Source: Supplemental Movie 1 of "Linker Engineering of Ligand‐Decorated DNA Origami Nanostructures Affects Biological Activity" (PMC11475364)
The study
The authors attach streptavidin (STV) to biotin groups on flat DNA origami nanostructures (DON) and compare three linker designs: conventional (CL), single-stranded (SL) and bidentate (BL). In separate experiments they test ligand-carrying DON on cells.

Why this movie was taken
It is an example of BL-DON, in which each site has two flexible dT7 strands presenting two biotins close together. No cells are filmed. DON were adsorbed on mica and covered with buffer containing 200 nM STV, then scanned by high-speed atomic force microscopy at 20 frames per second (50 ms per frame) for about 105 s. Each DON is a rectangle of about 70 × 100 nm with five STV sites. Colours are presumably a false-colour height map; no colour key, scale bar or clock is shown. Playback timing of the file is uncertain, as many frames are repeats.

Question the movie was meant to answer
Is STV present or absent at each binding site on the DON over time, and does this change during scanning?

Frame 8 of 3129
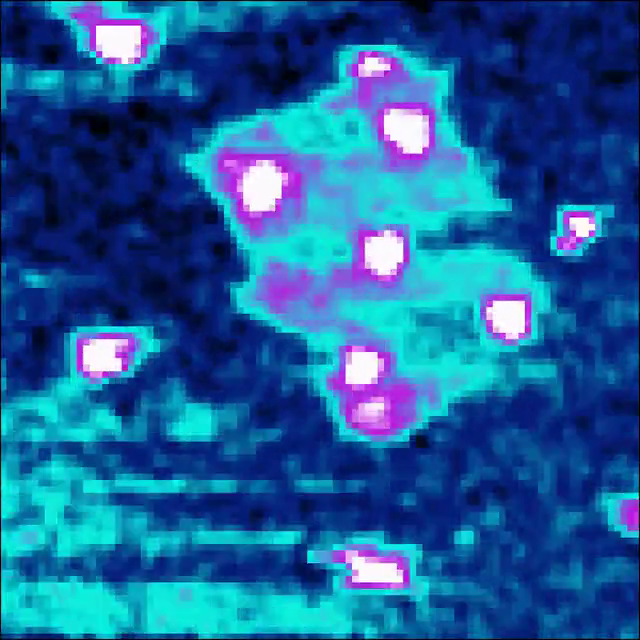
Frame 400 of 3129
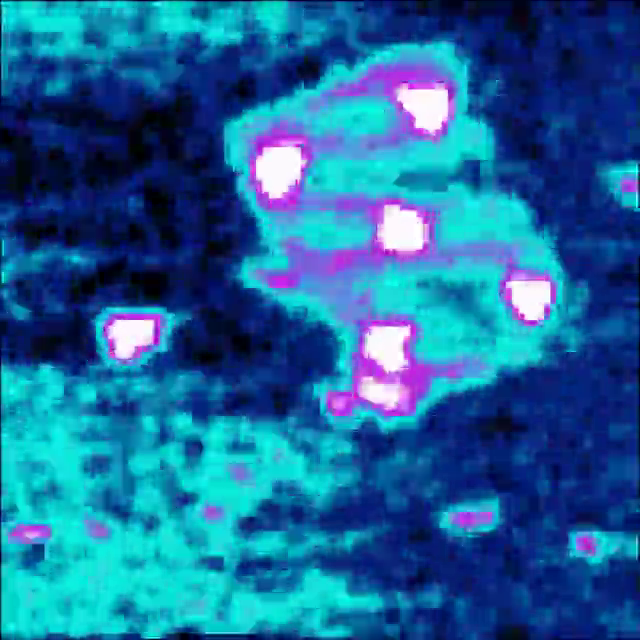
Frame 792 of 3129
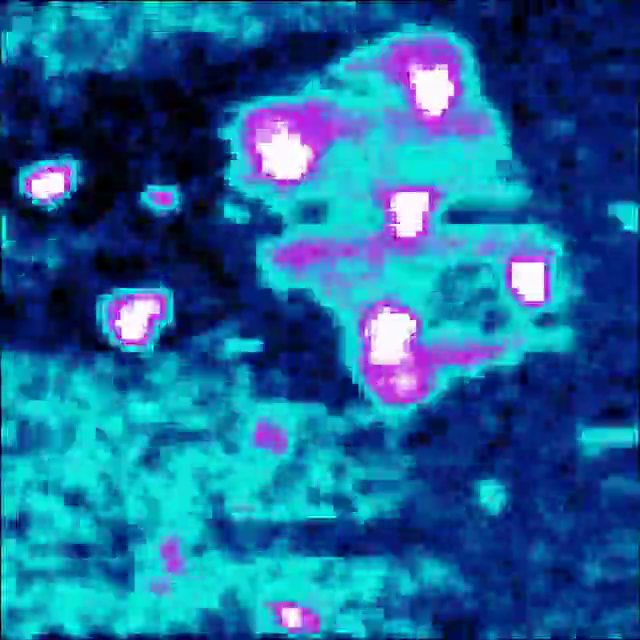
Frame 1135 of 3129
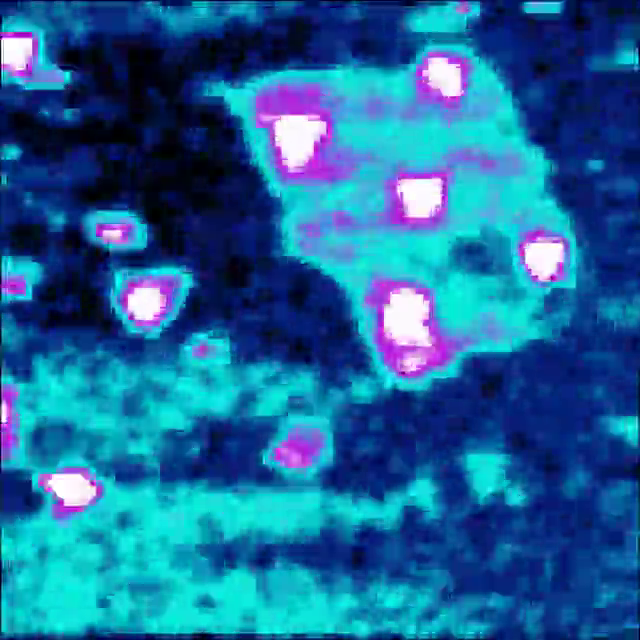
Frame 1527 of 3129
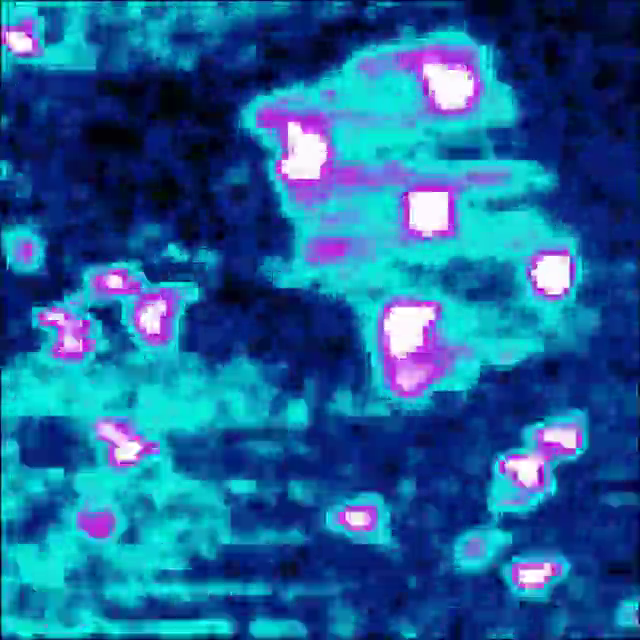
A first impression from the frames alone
The DNA opening between the lower corners closes when the outer corner lacks its STV peak. Seen: a low area between these sites appears within the first seconds (frame 97), becomes more persistent late, and per the notes fills with DNA in all three views in which the outer lower-corner peak is absent (895, 943, 2869), returning with the peak. Inference: a broken sheet would not heal within a view, so bound STV may pass tip force into the helices, strain them, or spoil tip tracking beside the tall peak. Since it sometimes closes with STV present early on, STV seems to favour the opening without being sufficient for it.

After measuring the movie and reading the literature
Gap beside protein is probably a scan-line artefact
On one DNA sheet a dark "hole" vanishes in all 3 of 521 views in which the streptavidin beside it is missing, but the change follows the microscope's scan lines, so it is more likely a measurement effect of scanning over a tall protein than DNA that opens and heals.

The deciding tests, trace against retrace, a rotated scan and raw heights, cannot be run on these files, so the cause is inferred.

The observation is real, for one site on one DNA sheet. I converted colour to a height scale, tracked the five proteins and measured 521 views. The outer lower-corner peak is lost in three (895, 943, 2869), and in 3 of 3 the dark area beside it rises to the height of intact DNA. Of 514 views with the peak, only frame 937 is half filled or more. Early closure with protein present is partial only.

The reading as an opening in the DNA is less secure. Subtracting peak-present from peak-absent views gives no hole-shaped patch but a straight band in the protein's own scan rows, right across the sheet. In frame 937 the upper rows lack the protein and look whole, the lower rows have it and show the gap, and a streak marks the switch. This is a single event.

The single-stranded-linker movie allows an independent test. At its left-corner site DNA in the protein's rows reads 1.41 with protein (138 views) and 1.83 without (40). Bare mica beyond the sheet also drops, 0.85 against 1.14, and did so in 3 of 3 adjacent switches, while rows above and below do not change. Strained helices cannot lower mica.

Several results go against a simple account. Of five testable sites in that movie one is clear, one weak and three show little or nothing. The conventional-linker movie shows no difference next to its site, with four empty views. In the main movie mica in the same rows hardly changes, so mica spill is shown in one movie only. The low side is left of the protein in one movie and right in the other. Simulated polynomial levelling is too weak (0.13-0.58 predicted, about 0.8 seen) and misses the mica drop.

I favour a scan-line height error after a tall protein, probably feedback or tip force, at about 82% including line-processing errors. A protein-dependent opening of this sheet stays at 12%.

The paper scores protein as present or absent and plots tip-related loss; I found no mention of openings in the text or in the HS-AFM figures viewed. The nearest work, PMC7496922, describes raised tails along the fast axis and feedback-lag forces at streptavidin on origami. What remains is a lowered, occupancy-linked version at two sites: a caution about reading holes beside tall ligands.

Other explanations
1. Least-squares line levelling pulled by the peak. I simulated degrees 0-3. Main: predicted gap change 0.13-0.58 against observed 0.77-0.80, and wrong right of R (0.13-0.44 predicted; 0.17 and -0.10 seen). SL: predicted mica change about -0.04 to +0.04 against -0.14 to -0.25 per peak unit. Unmasked polynomial levelling alone does not fit. Clipped peaks make the predictions lower limits, and other line processing is untested. About 22% for line processing as the main cause.
2. Reversible tip indentation of a weakly held DNA patch. For: DNA-confined in the main movie, site-specific in SL, strips near mica level in 1165, 1969, 2023, 2371. Against: SL mica drop. Counted within the force version.
3. Real opening of helices held open by bound STV. For: 3 of 3 fills, fixed place, little mica change in the main movie. Against: scan-aligned band, switch within a few lines in 937, SL mica drop (another DON and linker). About 12%.
4. A folded flap mistaken for STV. For: peak and gap vanish together. Against: designed five-spot position, fill far beyond a flap. About 3%.
5. Chance: 3 peak-less views among the top 4 gap heights of 521, about 2e-7 if random (arithmetic). Excluded.
Remaining 3%: other.

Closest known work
Nearest: PMC7496922 (opened by passages), HS-AFM of streptavidin on DNA origami. Same: tails along the fast axis ("parachuting") and forces at protein slopes from finite feedback response. Different: raised tails and STV loss, not a lowered DNA band that fills when STV is absent. Left as new: only this depressed, occupancy-linked form, at 2 sites in 2 movies.
PMC11821051 (opened by passages): parachuting behind falling edges, worse with speed; mentions undershoot. Test grids, no DNA.
PMC5905267 (abstract only): foreground must be excluded before flattening.
PMC11475364 (source, opened): tip stress on STV occupancy; openings not reported.

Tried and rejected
- Duplicate frames: none among kept views.
- Constant row offset: disfavoured in the main movie by unchanged mica.
- Polynomial levelling, degrees 0-3: too weak and wrong shape.
- Universal effect of any STV: contradicted by SL RC, RL, RT.
- Mica-particle control (main, 2748 particle rows, not independent): left -0.56, right +0.08. Not used as support: the reference rows lie on uneven, striped mica.
- Pooled row-by-row table: confounded by row position; only 3-6 peak-less rows per central offset.
- On-row contrast beside other main STVs: mixed signs, no empty views at those sites, so no test.
- First SL pass: overlapping LL/LC regions, no time control; replaced by checks. A check's SL part crashed.
- CL site U: small, inconsistent differences.

